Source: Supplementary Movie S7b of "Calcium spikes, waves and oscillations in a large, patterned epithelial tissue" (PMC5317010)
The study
The authors dissect wing imaginal discs, the larval epithelial sacs that form the adult wing and part of the thorax, from third-instar Drosophila larvae. They film calcium in them in culture and ask what affects it.

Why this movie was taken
It is one step of a comparison of culture media. The same disc was filmed in turn in PBS, in Schneider's medium, and in Schneider's medium with 5% fly extract (made from whole adult flies); this movie is the fly extract step. The disc expresses the calcium sensor GCaMP5G ubiquitously (greyscale, brighter when calcium is higher). Single panel, fluorescence imaging with a 470 nm LED and a 20x objective, at 23 °C. The printed clock is in min:s and runs from 00:00 to 113:45; how clock zero relates to the medium change is not stated. The end frames show no scale bar and no labels for disc regions.

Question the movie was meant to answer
How does calcium behave over space and time in a wing disc cultured with fly extract?

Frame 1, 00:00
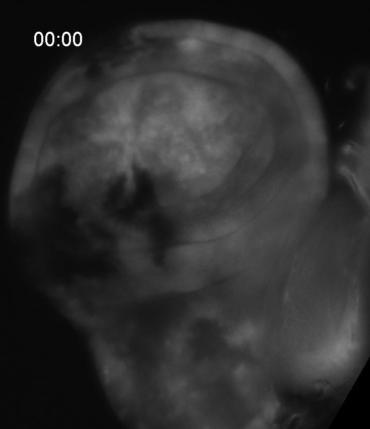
The wing disc is a flattened epithelial sac. A thick columnar layer, which will form the wing blade, hinge and part of the thorax, faces a thin peripodial layer across a narrow lumen. The broad, rounded end probably holds the oval pouch (future blade), set off by curved folds of the future hinge, and the narrower end is probably the notum.

In this and other epithelia, calcium typically rises when phospholipase C makes IP3, which opens IP3 receptors on the endoplasmic reticulum. SERCA pumps then refill the store, and innexin gap junctions can pass the signal to neighbours. Fly extract carries a mixture of adult factors, some of which may activate receptors upstream of this pathway. The experiment asks whether the cells then signal singly, as travelling waves, or all together.

At clock zero, GCaMP5G signal is moderate and patchy across the pouch and dimmer in the surrounding folds, with no sharp wavefront or isolated flashing cells. Some pouch cells may already have raised calcium, but tissue thickness and sensor level also affect brightness, so one frame cannot separate activity from baseline. The dark patches at the pouch edge probably reflect something blocking light rather than low calcium.

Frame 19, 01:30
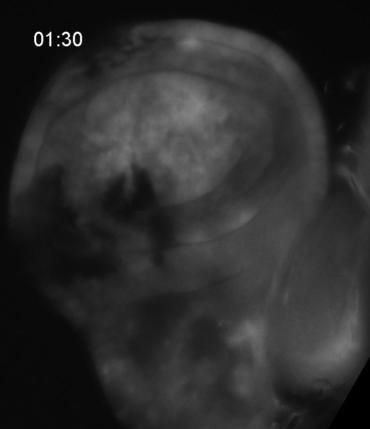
The disc cells are already signalling: over 90 seconds calcium rises and falls locally, in different regions at different times, rather than in one disc-wide flash. In the pouch, GCaMP5G patches reshape within 15 seconds while overall brightness stays similar, and by 01:30 raised signal extends more evenly to the pouch margin nearest the notum. That turnover makes part of the opening patchiness activity, not just thickness or sensor level.

Outside the pouch, a hinge fold on the notum side brightens by about 00:30–00:45, weakens at 01:00 and partly recovers by 01:30. A spot in the opposite fold dims near 00:45 and returns by 01:15. Along the presumed notum edge, signal appears at the far end near 00:30, then closer to the pouch, suggesting a travelling wave.

These rises and recoveries fit IP3-driven release followed by SERCA refilling, with gap junctions probably recruiting neighbours. Whether fly extract is the trigger cannot be judged from this interval alone.

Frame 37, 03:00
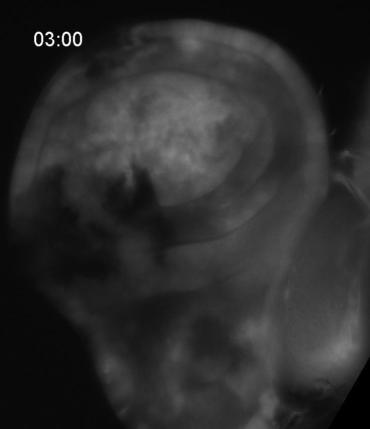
The disc keeps signalling in repeated local episodes, with neither a shared beat nor a drift back to quiet. In the pouch, the GCaMP5G pattern reshuffles while overall signal stays moderate. Cells near the notum-side margin, beside the dark patches, dim around 02:15; those farther in recover by 02:30 while the margin itself stays lower. A compact focus on the side away from the dark patches flares at 02:45 and is largely gone by 03:00. Such brief foci may be small groups of cells releasing stored calcium, and the overlapping episodes would keep the pouch average steady.

The notum-side hinge fold fades after 01:30, stays low until about 02:45, then brightens again at 03:00, so the same region can fire again once its stores and IP3 receptors have presumably recovered.

In the presumed notum, the wave that started at the far end carries on past the pouch-side end of the edge and lights the disc margin toward the hinge at 01:45–02:00. That ordered sweep strengthens the case for relay between neighbours. The edge patch then weakens, a patch farther from the pouch appears at 02:15, and the far end lights again from 02:30 while the stretch between stays dim, so a fresh episode there is more likely than a backward spread.

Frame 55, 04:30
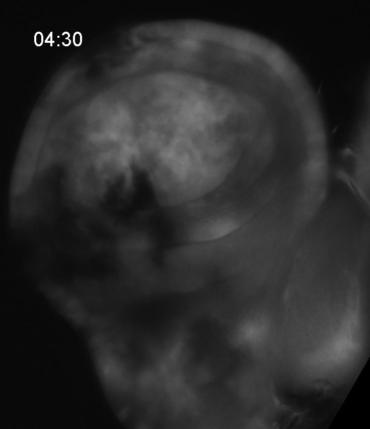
The disc keeps firing locally, and the notum-side hinge fold now shows how soon the same cells can fire again. A compact GCaMP5G rise appears there at 03:15, shifts along the fold away from the dark patches by 03:30, and fades at 03:45. A broader rise follows at 04:00, concentrates nearer the dark patches by 04:15, and is weakening at 04:30. The two peaks lie about a minute apart and shift in opposite directions, so the fold probably has no fixed initiation site. Gap-junction spread, with store refilling and receptor recovery between episodes, would fit.

Pouch cells continue their patchy turnover. A focus strengthens at 03:15, softens by 03:30, and the same area brightens again around 04:00. By 04:30 a dimmer band separates two more active areas.

In the presumed notum, the far-end edge signal fades by about 04:00, while the patch nearer the pouch, already raised at 03:00, persists as a compact spot. That overlap gives no clear support for a wave travelling between them.

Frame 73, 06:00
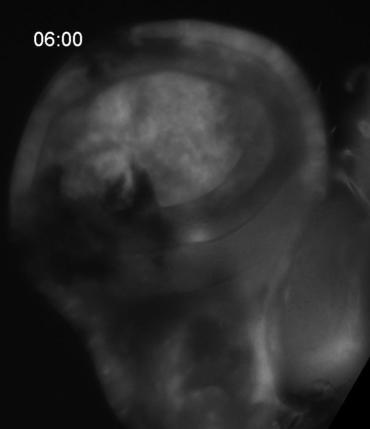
The disc cells again show calcium spreading between neighbours, this time perhaps from two places. Along the presumed notum edge, the compact patch fades by about 05:00. GCaMP5G then rises at the far end near 05:15, fills a strip by 05:30 and advances toward the pouch by 05:45, remaining lit at 06:00. That ordered advance supports a travelling wave, with the direction suggested by the first episode. A separate stretch of disc margin toward the hinge is already lit at 05:15, however, and by 05:45–06:00 the strip and this margin are lit together, so the whole edge need not have been recruited from one source. Gap-junction relay of IP3 or calcium is probable, since such waves in wing discs need Innexin 2 (PMC4980486), though a released signal could also contribute.

The notum-side hinge fold dims at 04:45, peaks as a compact focus nearer the dark patches at 05:15, is low at 05:45 and rises again at 06:00. This focus re-fires within 45–60 seconds, but cells farther along the fold that fired at 04:00–04:15 stay low throughout, so successive peaks do not all engage the same cells. Store refilling and IP3-receptor recovery probably set the shortest interval.

Pouch cells even out around 05:00–05:15, then a focus away from the notum sharpens by 05:45 beside a dim patch, which partly refills by 06:00. Regions still keep separate timing.

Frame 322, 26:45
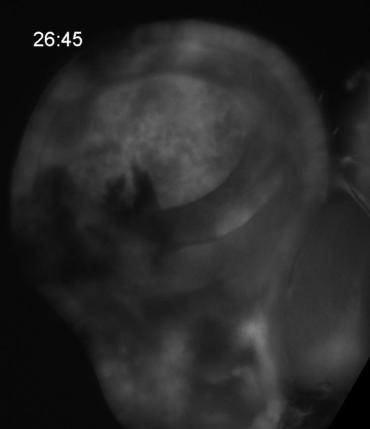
After some twenty minutes the disc is still signalling regionally, and notum cells now relay calcium in a larger, repeating pattern whose direction can reverse. Before 20:45, GCaMP5G lights the margin near the hinge at 19:30, reaches the pouch-side end of the notum edge at 19:45 and runs toward the far end by 20:00, where the tip had already lit separately. The signal then curves around a dim central area and dies away. Along the same edge, signal is low from 23:00 to 24:30, rises at the far end by 25:15, reaches the pouch-side end by 25:30–26:00 and starts to turn inward at 26:45. The edge therefore repeats after five to six minutes, compared with roughly two to three and a half at first, and can be entered from either end. Slower recovery of stores or IP3 receptors, or weaker receptor drive, could lengthen the gap.

The notum-side hinge fold also slows, to bursts about four to six minutes apart from 10:15 onward. It is quiet around 23:00–23:45, then fires from 24:30 with a shifting peak.

Pouch cells stay finely patchy but about 15% dimmer than at 06:00. The neighbouring tissue dims by more than that, so bleaching alone could account for it and a fall in calcium need not be invoked.

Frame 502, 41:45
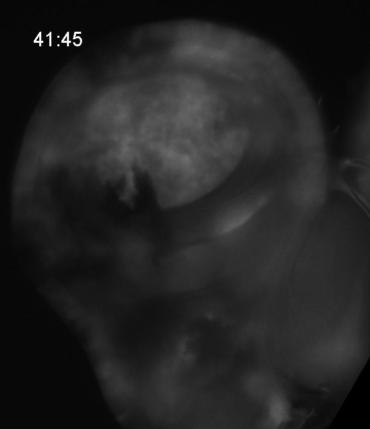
The disc has settled into slow, repeating regional waves, and the notum relay now traces a longer route. GCaMP5G rises at the far end of the notum edge from 35:45, fills the edge by 37:15 and gathers at the pouch-side end by 38:45. One branch then continues along the disc margin toward the hinge by 40:15, while another turns inward around the dim central area, with a weak spot on its other side at 41:45, just as the far end relights. The roughly six-minute interval has therefore held at the far end. A circulating wave re-entering recovered cells is possible, but a recurring source at the far end fits equally well.

The notum-side hinge fold peaks at 36:30, shifts toward the dark patches by 38:00, stays low from 38:45 to 41:00, then fires again. This silence between bursts keeps its cycle in the five-to-six-minute range, much slower than the sub-minute re-firing of the first minutes. Slower store or IP3-receptor recovery, or weaker stimulation, could explain this.

Pouch cells keep reshuffling at about their 26:45 brightness, arguing against steady run-down.

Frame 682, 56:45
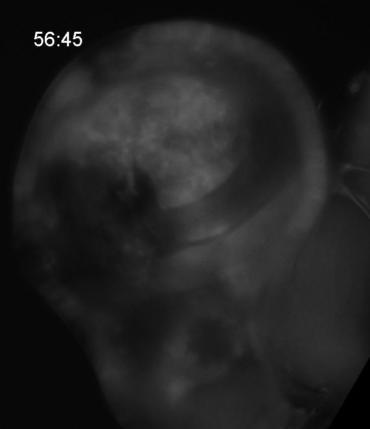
The disc cells still signal in waves about six to seven minutes apart, but the notum relay again begins from the hinge side, as at 19:30. GCaMP5G rises along the disc margin near the hinge at 50:45, extends down the notum edge by 51:30 and fills it by 52:15. Signal then works inward from the pouch-side end, joins a rim already lit across the dim central area into a nearly closed ring by 54:30, and fades. Entry from the hinge weakens my earlier case for a fixed far-end source and makes re-entry more plausible, although a faint focus inside the notum at 50:45 could mark a second source.

The notum-side hinge fold is quiet until 53:00, peaks at 53:45 and shifts toward the dark patches by 55:15–56:00. It peaks after the notum edge this time, but peaked before that edge filled around 37:00, so the regions probably run as loosely coupled oscillators.

A further rise at the presumed ventral margin, opposite the notum, at 54:30 reaches the flank bearing the dark patches by 56:45, while a brief flare at the pouch's ventral edge at 55:15 subsides.

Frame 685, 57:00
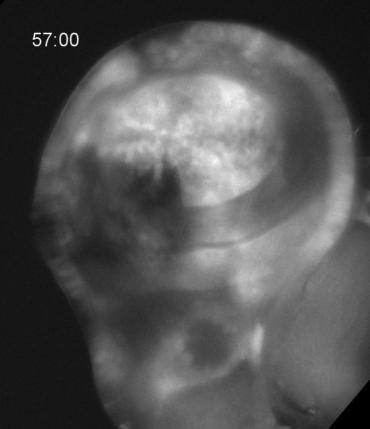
The disc cells probably did not all raise calcium together here. The pouch, dim hinge folds, dark patches, neighbouring tissue and even the surrounding medium brighten at once, while the disc turns and shifts, so a new recording or changed exposure probably begins at this point, exactly halfway through the clock. Time may be missing, so the 15-second gap cannot be trusted, and baselines and wave phase must be re-established.

Calcium is still regionally uneven. Relative to their surroundings, cells in the notum-side hinge fold have lost the compact GCaMP5G focus present at 56:45, while a small patch beside the notum, next to the neighbouring tissue, now stands out. The rim and spot by the dim central notum persist. These differences suggest local signalling continues, but give no direction.

Pouch cells remain mottled on both sides of a thin dim line, possibly the dorsal–ventral boundary. Whether cells there hold less calcium, or a shallow crease dims them, requires later frames.

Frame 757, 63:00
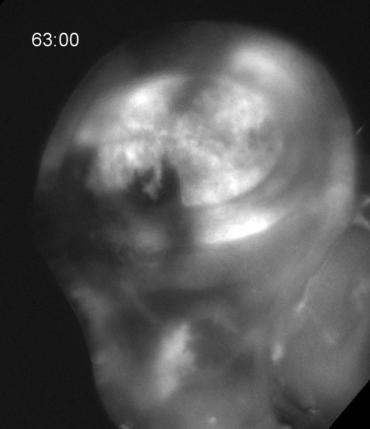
The disc cells carry a slow wave that now clearly includes the rim of the pouch. From 58:00 to 60:00 cells around the pouch edge and in the ventral outer tissue, opposite the notum, lose GCaMP5G signal while central cells stay raised, so this is not an exposure change. Signal then re-enters at the pouch end nearest the neighbouring tissue by 61:00, fills the notum-side margin by 62:00 and relights the opposite end by 63:00. The notum-side hinge fold follows the adjoining rim by about a minute, moving toward the dark patches, and the ventral margin flares; that flare is blurred, so overlying peripodial cells may contribute.

Such ordered recruitment fits relay through gap junctions, with the rim's quiet phase probably reflecting store and IP3-receptor recovery. Central cells may get stronger drive or recover faster.

In the notum, signal runs along the edge from 58:00 to 60:00, condenses beside the dim centre at 61:00, and appears on its far side at 63:00, consistent with circulation.

Cells in part of the dark pouch-edge area light up at 58:00 and 63:00, so low calcium, not only blocked light, darkened it.

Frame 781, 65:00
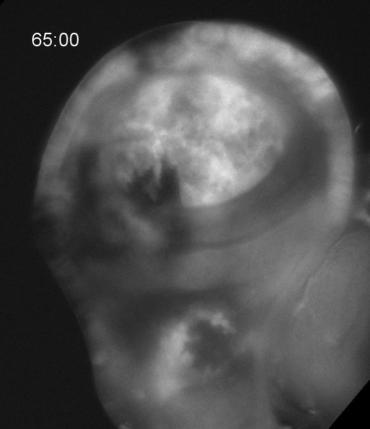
The pouch cells now carry the rim wave most of the way round. After reaching the end opposite the neighbouring tissue at 63:00, raised GCaMP5G fills a dim gap in the ventral rim by 63:15, peaks beyond it around 63:45–64:00 and fades by 64:45. Cells on the notum-side margin, which filled at 62:00, dim meanwhile and rise again beside the dark patches at 64:45–65:00. That return after about three minutes could be re-entry, but a link from the fading ventral rim is not visible; central cells could instead have reignited the margin.

The notum-side hinge fold's focus shifts toward the dark patches and is spent by 64:45. A curved band beyond them brightens around 64:15, probably the wave continuing there. The ventral flare spreads into a band along much of the outer margin by 65:00.

In the notum, signal advances around the pouch-facing side of the dim centre while cells behind stay lit. This strengthens the case for circulation, with long-lasting calcium elevation.

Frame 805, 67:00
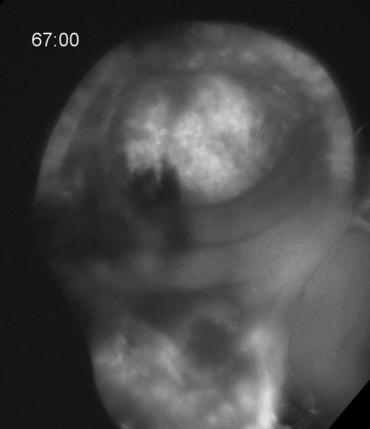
The outer pouch cells have now gone quiet almost together, while central cells stay active. GCaMP5G signal persists across the pouch until about 66:15, then retreats from both ends and the ventral rim by 67:00, opening a dim notch ventrally and leaving roughly half of the pouch raised. This resembles the quiet phase reached by 60:00, so the rim probably cycles in about seven minutes. The margin's second rise at 65:00 did not launch another lap, which weakens re-entry there and favours reignition from the centre. SERCA clearance without new IP3 would explain the dimming. The ventral outer band also fades, leaving scattered bright specks, perhaps single cells with their own release.

Notum cells meanwhile recruit broadly. The arc facing the pouch fades, but by 65:45 patches rise at the free edge, toward the notum tip and, separately, on the other side of the dim centre. The last grows into a bright strip beside the neighbouring tissue by 67:00. My circulation account now looks too simple: more than one front or source is probably active, although a link through unseen tissue is possible.

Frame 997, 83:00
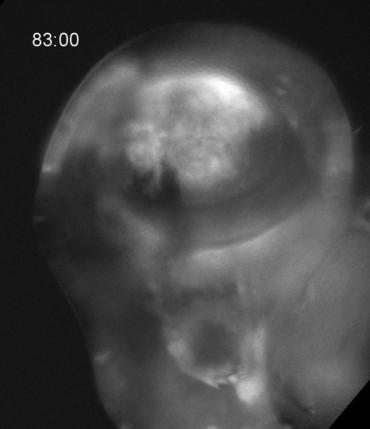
The disc cells still cycle, at intervals of about five and a half to seven and a half minutes, and the pouch rim keeps the same sense of travel as earlier. At 77:00 raised GCaMP5G occupies the ventral rim and the notum-side margin. The two join across the pouch end nearest the neighbouring tissue by 77:45, then fade until only central cells are active at 80:00. Fronts that meet probably extinguish because each runs into cells whose IP3 receptors have not recovered.

The opposite end relights at 80:45, and signal sweeps through the ventral rim by 82:15–83:00, nearly restoring the 77:00 state. That quiet gap favours reignition from central cells over continuous rim circulation, though the dark patches could hide a link.

Calcium also rises outside the rim: ventrally at 78:30, in the notum-side hinge fold at 79:15–80:00, and in the opposite flank from 81:30. The neighbour-side outer margin carries its own front from the hinge to the ventral end between 77:00 and 80:45.

Notum cells fire on alternate sides of the dim centre, ending in a tip-side arc. Pouch quiet phases are deepening, however: about half of the pouch stayed raised at 67:00, but about a quarter at 74:30 and two fifths at 80:00. The sustained central activity is therefore probably weakening.

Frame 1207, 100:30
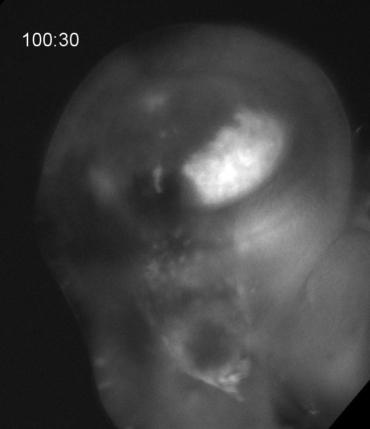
The pouch cells have changed mode: instead of a travelling rim around a persistently active centre, nearly the whole pouch now fires and then goes silent. The change comes in steps. From 83:30 to 85:30 central cells fade and the rim wave shrinks to an arc nearest the neighbouring tissue; that arc slides onto the notum-side rim by 86:00 and grows across the pouch by 88:30, so the last rim wave lights the first large one. The pouch is almost silent by 91:30. By 94:30 two intense GCaMP5G territories nearly meet, merging by 95:15; signal retreats to a central patch at 97:30 and none at 98:15–99:00. Peaks exceed those at 83:00 without matching brightening of neighbouring tissue, so calcium release is probably larger, perhaps because longer rest lets stores refill; weakening IP3 drive could prolong that rest.

A new focus ignites by 99:30 in the notum-side pouch, toward the neighbouring tissue, and spreads with a sharp front by 100:30. With the centre silent beforehand, my account of central cells reigniting the rim fails for this cycle.

Along the neighbour-side outer margin, signal starts partway along the flank around 95:00, spreads both ways and reaches the hinge by 98:00, so direction there is not fixed. Notum cells, mostly quiet from 94:30 to 99:45, light from 100:00 alongside the hinge and separate pouch spots, suggesting closer regional timing, though several sources remain likely.

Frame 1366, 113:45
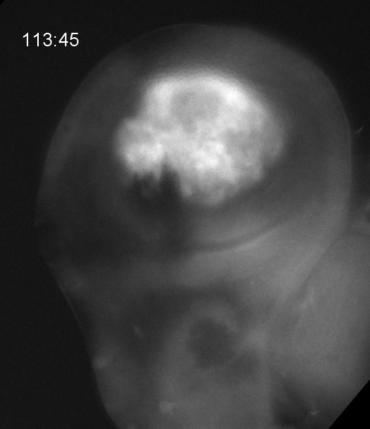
The pouch cells now alternate between near-complete firing and near-complete silence. The wave already spreading at 100:30 covers almost the whole pouch by 101:30 and is gone by 104:00. A compact GCaMP5G focus in the ventral, neighbour-side pouch starts the next at about 106:00; it fills most of the pouch by 107:45, retreats to two patches by 109:15 and is essentially gone from 110:00 to 112:15. A focus then erupts at 112:30, close to the 106:00 site, and the wave occupies most of the pouch by 113:45. Cells in part of that first-lit territory are already dimming at 113:45, as expected if release gives way to SERCA uptake and IP3-receptor recovery behind an outward front, probably relayed by gap junctions. Two waves running share a start, so an initiating group may hold for a cycle or two, but the notum-side start of the 100:30 wave argues against a permanent pacemaker.

As the pouch falls silent, a hinge focus flares near the neighbouring tissue (109:15–109:30) and thin strips light along the pouch edge. The outer margin fires from partway along the flank, ventrally by 110:30 and toward the hinge by 112:30.

Notum cells fire during and after the first wave, then mainly at 109:00–111:00, and are quiet as the pouch reignites, so the closer regional timing I suggested at 100:30 does not hold. Excitability persists to the end, though this movie alone cannot credit the fly extract.

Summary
The wing disc's epithelial cells raise and clear calcium repeatedly, and neighbouring regions recruit one another in waves. In other work, wing-disc waves need the IP3 receptor, SERCA and Innexin 2 (PMC4980486), so store release, refilling and gap-junction relay are the probable mechanism here, but none was tested.

From 00:00 to 06:00 pouch cells flicker in changing patches, while hinge-fold and notum cells fire in separate episodes. Hinge peaks can come 45–60 seconds apart at first, though often in different cells of the fold. From about 10:00 hinge bursts lengthen to mostly four to seven minutes apart, and notum waves to about five to seven. Notum waves enter the edge from either end.

At 57:00 brightness jumps everywhere and the disc shifts, probably a new recording. From 58:00 to about 83:00 pouch-rim cells cycle around a persistently active centre, but the quiet phases deepen. The last rim arc seeds a pouch-wide wave at 86:00–88:30, the pouch first falls almost silent at about 91:30, and it then fires almost completely every six to seven minutes, with strong firing again at 113:45.

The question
This movie answers the question for one disc. It clearly shows sustained, recurrent calcium activity for the whole recording: patchy turnover in the pouch (00:00–56:45), regional waves in the notum and hinge (19:30–20:45, 35:45–40:15, 50:45–54:30), rim cycles (58:00–67:00, 77:00–83:00), then waves across nearly the whole pouch separated by silence (94:30–113:45). Regions keep partly independent timing, and initiation sites and directions vary.

The companion movie of the same disc in Schneider's medium (S7a, 10:45 long) gives the contrast: the pouch stays smooth, fluctuating by under 1% against about 6% here, apart from a few isolated bright spots, persistent spots along the disc edge and no travelling wave in the frames viewed. The PBS companion (S6) is similarly quiet. This supports dependence on fly extract, as the authors' captions state. With one disc, a fixed order of media, an unknown medium-change time and a shorter Schneider's recording, these movies alone do not separate extract from elapsed time. The 57:00 discontinuity prevents comparing absolute brightness between halves and may hide missing time.

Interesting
1. Pouch cells go from persistent activity with rim cycles to near-complete firing and silence between about 74:00 and 91:00. The share of pouch raised at successive quiet phases is about a half (67:00), a quarter (74:30), two fifths (80:00), a fifth (85:00) and almost none (91:30), so this is a staged change. In other discs, stronger fly-extract stimulation takes the pouch from waves to continuous "fluttering" (PMC8601605), so a falling stimulus could move it the other way; fuller stores or stronger coupling could also contribute. I am confident in the change, but not the cause. Refreshing extract mid-culture, or imaging an IP3 sensor, would separate waning stimulus from tissue change.

2. The pouch–hinge border seems to become a stronger barrier. Rim waves peaking at 62:00, 70:45 and 77:30 are each followed by strong hinge firing after about one to two minutes, whereas the later, equally bright pouch waves bring weak hinge rises, except near 101:45. Weak coupling or different receptor levels could make the border a partial barrier, and the authors' caption for young discs (S4) says pouch waves do not cross the dorsal hinge folds. I am moderately confident; folding and focus may sharpen it, and separate hinge sources are possible. Local IP3 uncaging on either side, with and without innexin knockdown, would test this.

3. Late pouch waves start from a surviving rim arc (85:30–86:00), two territories (93:45), the notum-side pouch (99:30), then twice running from nearly the same ventral site (106:00, 112:30). Many cells may therefore be able to initiate, with one group holding the lead for a cycle or two. I am fairly confident there is no permanent pacemaker over these cycles. Mapping many ignitions, then ablating recent sites, would test it.

